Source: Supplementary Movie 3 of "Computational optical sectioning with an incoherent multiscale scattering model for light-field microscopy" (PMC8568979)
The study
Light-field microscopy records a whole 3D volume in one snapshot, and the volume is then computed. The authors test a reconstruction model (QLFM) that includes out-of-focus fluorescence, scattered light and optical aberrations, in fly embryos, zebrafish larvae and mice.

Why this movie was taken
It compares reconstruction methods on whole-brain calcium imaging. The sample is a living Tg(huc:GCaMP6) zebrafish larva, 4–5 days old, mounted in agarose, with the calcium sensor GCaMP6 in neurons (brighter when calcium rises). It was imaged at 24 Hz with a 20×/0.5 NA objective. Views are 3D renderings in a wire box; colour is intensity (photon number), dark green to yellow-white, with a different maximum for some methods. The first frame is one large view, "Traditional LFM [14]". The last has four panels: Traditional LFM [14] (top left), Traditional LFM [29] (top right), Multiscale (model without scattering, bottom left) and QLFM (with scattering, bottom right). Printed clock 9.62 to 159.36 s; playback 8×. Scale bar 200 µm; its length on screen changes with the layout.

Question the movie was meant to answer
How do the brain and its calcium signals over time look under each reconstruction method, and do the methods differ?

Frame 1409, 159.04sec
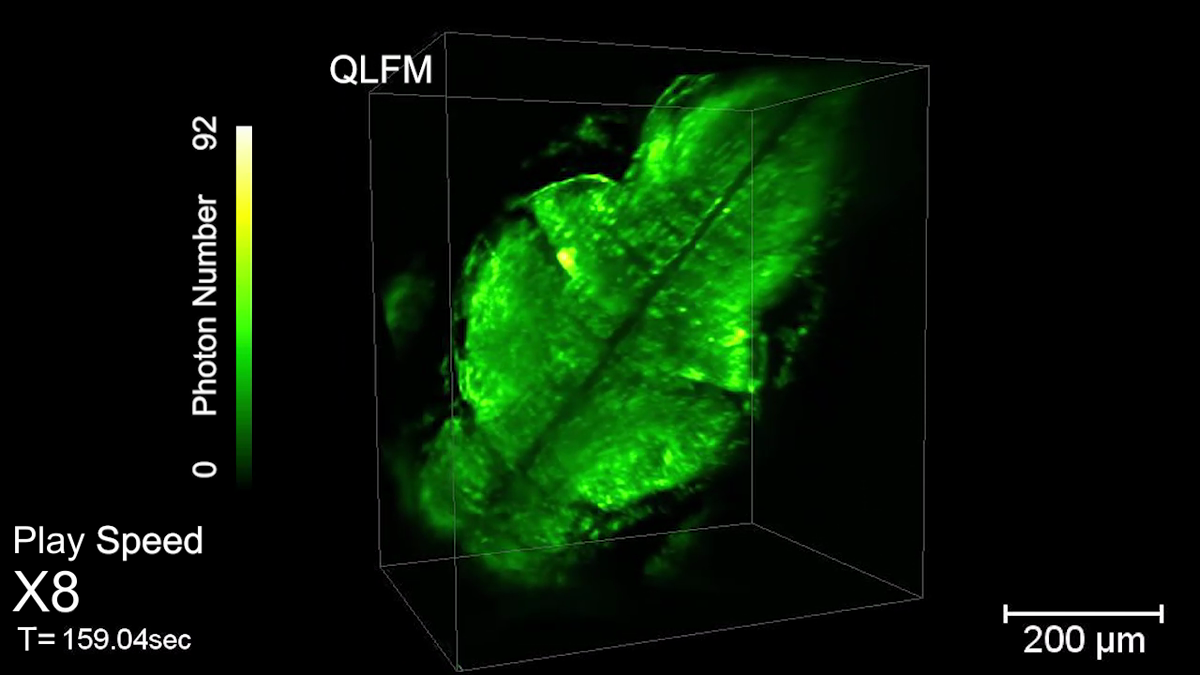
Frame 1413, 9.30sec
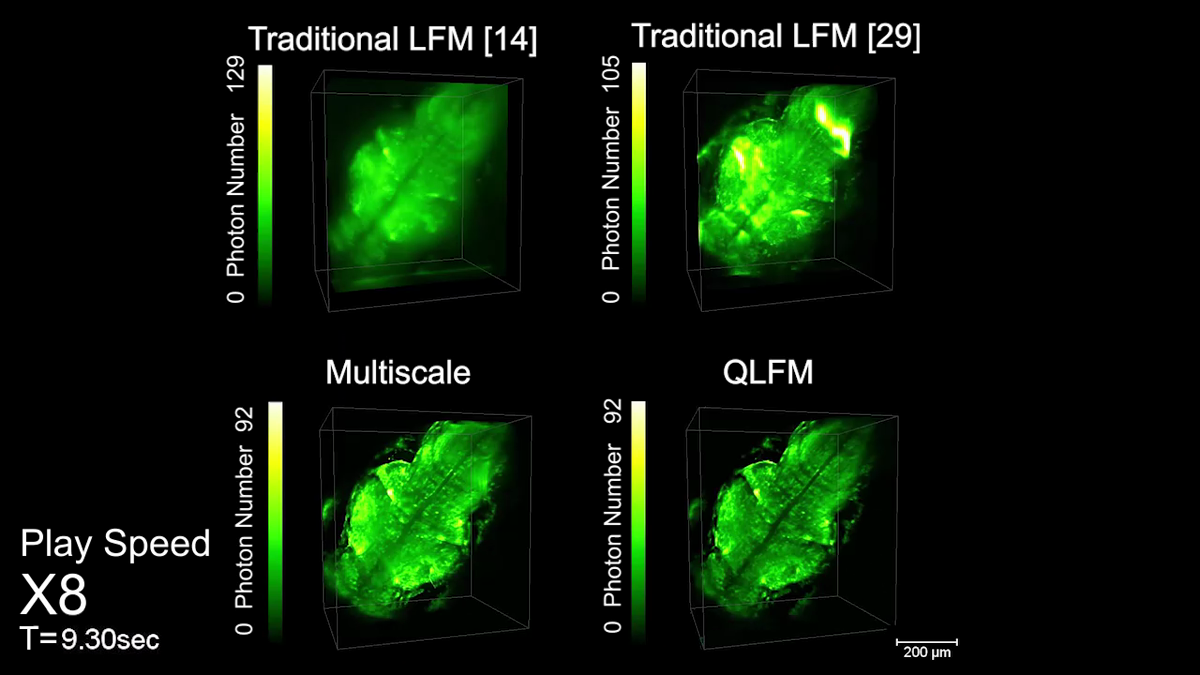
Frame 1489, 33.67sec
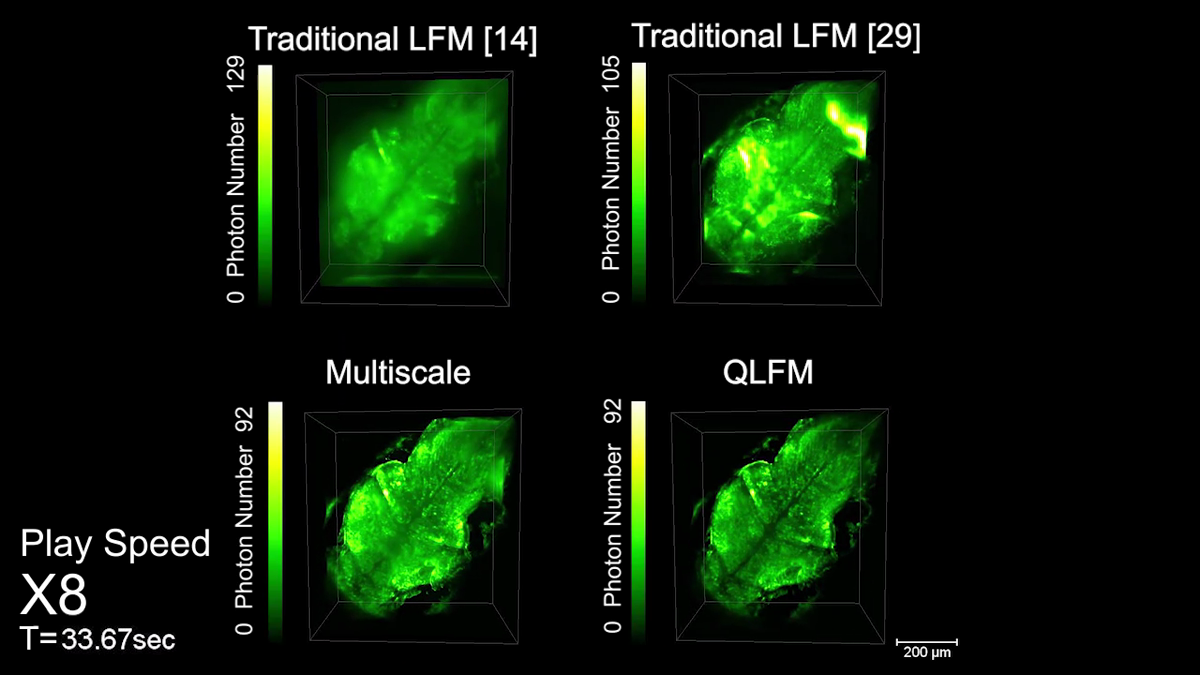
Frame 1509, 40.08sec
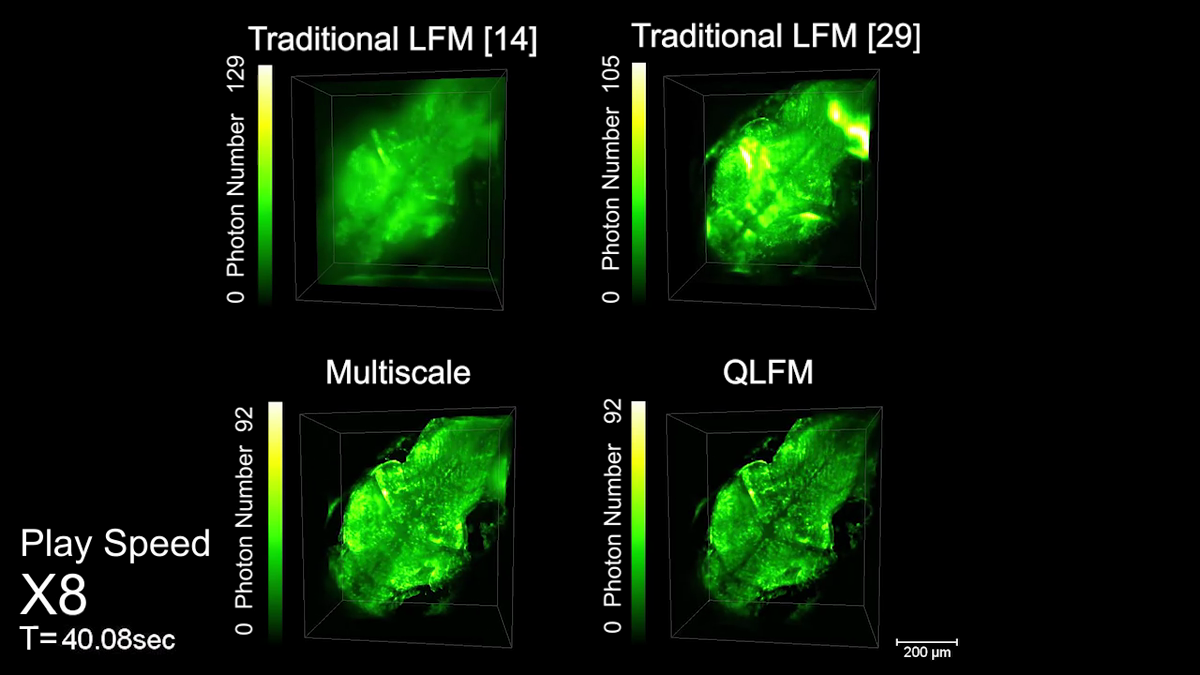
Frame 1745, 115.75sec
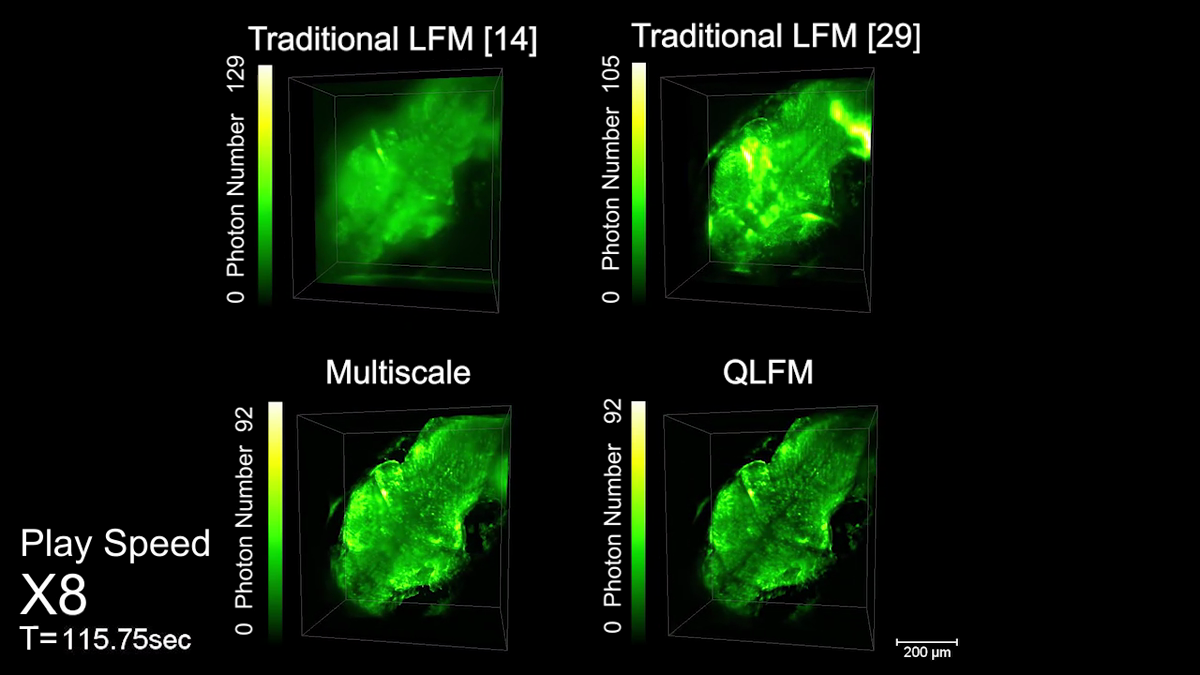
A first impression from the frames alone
Two brain-wide bursts 2.5-3 s apart, with a tissue jolt seen only during the second. Seen: cerebellum and hindbrain flanks rise about 20-25% at 34.95 s, fall back by 36.23 s, then rise again to about 17-35% at 37.51 s. Tissue jumps about 3 µm only at 37.5-37.8 s while the box turns smoothly. All four reconstructions show a pair of bursts. Established: hindbrain and cerebellar populations are active with fictive swims in other larvae (PMC4841782). Inference: the first burst may be a motor command that failed to move the agarose-held body, or a preparatory state, and the second crossed the threshold for movement. If so, the first burst is a rare brain-wide event that sensory feedback from movement cannot easily explain. A first movement too small or too brief for the 1.3 s sampling remains possible.

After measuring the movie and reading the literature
Paired brain bursts in a held fish larva
In one young zebrafish held in jelly, the hindbrain and cerebellum lit up in a short series of bursts; a clear jolt of the brain came with the later burst, and a weaker, unproven sign of movement came with the first, so the movie does not show that the first burst failed to move the fish.

What could not be tested comes first: there is no tail video, no nerve recording and no access to the 24 Hz volumes, so whether either burst was a swim attempt is inference from one event in one larva.

The calcium pair is real. In QLFM one hindbrain flank rises 23 %, falls to 4 % and rises 26 %, and a cerebellum-like box 29, 7 and 32 %, against a rest SD of 1-1.5 %. The other flank changes little. The four replays print different clock phases and together sample every 0.32 s: onset between 34.31 and 34.63 s, trough at 36.2-36.6 s, a step near 36.9 s and a maximum at 37.5-37.8 s. The second burst is compound. In the final 4-panel view the two Traditional panels run late, by about 0.32 and 0.64 s.

The later jolt is real: 5 of 5 boxes exceed 32 rest triplets in both Multiscale and QLFM. Its size runs from about 1.2 to 5.5 um by estimator.

Whether the first burst had no jolt is undecided. Three cerebellum/hindbrain boxes exceed rest and brightness-only simulations in each of three views: solo Multiscale at 34.63 s (1.0-1.5 um), and Multiscale and QLFM at 34.95 s (0.6-0.9 um). That favours a small movement. Against it, the simulated brightness bias points in the same direction; left hindbrain shows nothing beyond bias; LFM [29] gives different vectors; the boxes oppose each other and mostly do not match the later jolt; and the patch median is only 0.36 um. I put real movement at about 60 %. Either way, the first reader's 'only during the second' is not established, and the failed-command idea, which rests on absence of movement, is unsupported rather than disproved.

The simplest account is a run of swim or struggle attempts by an unparalysed larva; the Methods state agarose mounting and no anaesthetic for these fish. I give this about 70 %.

The paper plots the calcium part without comment: Fig. 4g trace 2 is nearly flat apart from peaks read by eye at about 34.8, 36.6 and 37.5 s. Supplements add nothing on it. Spontaneous swim-related hindbrain and cerebellar activity is established, most closely in PMC4841782; PMC6134141 reports bout-locked hindbrain activity and struggles in embedded larvae. The paper's other movies opened offer no repeat. No new biology is shown; what remains is finer timing and a panel offset useful to anyone re-reading this movie.

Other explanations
(a) First burst is a failed motor command or a preparatory state, with the later one crossing threshold: about 10 %. For: first shift is roughly a quarter of the later jolt by the block estimate, perhaps zero. Against: absence of movement is not shown; 0.32 s sampling can miss a brief twitch.
(b) First shift is an image-brightness bias, with the bursts still being motor activity or internal activity of unknown meaning: about 35-40 % for the bias itself (this overlaps the other explanations). For: same direction as simulated bias; LFM [29] disagrees. Against: size above the simulation in 9 of 9 box-views; but the simulation smooths out single-cell changes and may underestimate the bias.
(c) Spontaneous or sensory-driven network activity with no motor drive in burst one: about 15 %. Stimuli are not described in the passages read.
(d) Both bursts are focus or motion artefacts, not calcium: about 3-5 %. Against: brightness outlasts the jolt; the paper's single-neuron trace has the same peaks.
(e) Rendering artefact: not the cause of the later jolt, seen in two replays at near the same recording time; an apparent jump at 79.84 s in all panels with no calcium change is such an artefact, probably the view reversing.

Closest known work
PMC4841782 (opened, passages), nearest: whole-brain imaging of fictively swimming larvae, spontaneous swim-related activity in hindbrain and more weakly cerebellum. Same: regions and spontaneous character. Differs: motor nerves recorded.
PMC6134141 (opened, passages): head-embedded tail-free larvae, hindbrain activity locked to swim bouts; obvious struggles excluded. Differs: stimulus-driven, tail filmed.
PMC10942351 (opened, passages, preprint): light-field imaging with tail video; brain-wide mode follows tail vigor; pre-motor populations in cerebellum and hindbrain. 
PMC5644961 (opened, passages): light-field spontaneous activity in agarose-held larvae.
PMC10168698 (opened, passages): fly analogue.
Left as new: nothing biological established; only finer timing and a panel offset in this movie.

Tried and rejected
Running-median baseline (biased by rotation), replaced by a fitted one. One-sided displacement extrapolation in solo replays drifts. Otic/skin box as non-neuronal check: 0.68 um against brightness-only up to 0.76, so useless. Solo LFM [14] at 35.27 s not relied on: next frame carries a wipe. 4-panel LFM [14] not a synchronous witness, and its right-hindbrain null reaches 3.9 um. Least-squares displacement for the first burst was only about 0.5 um in QLFM and Multiscale. My first draft said the first shift matched the later jolt in direction; by box it mostly does not.

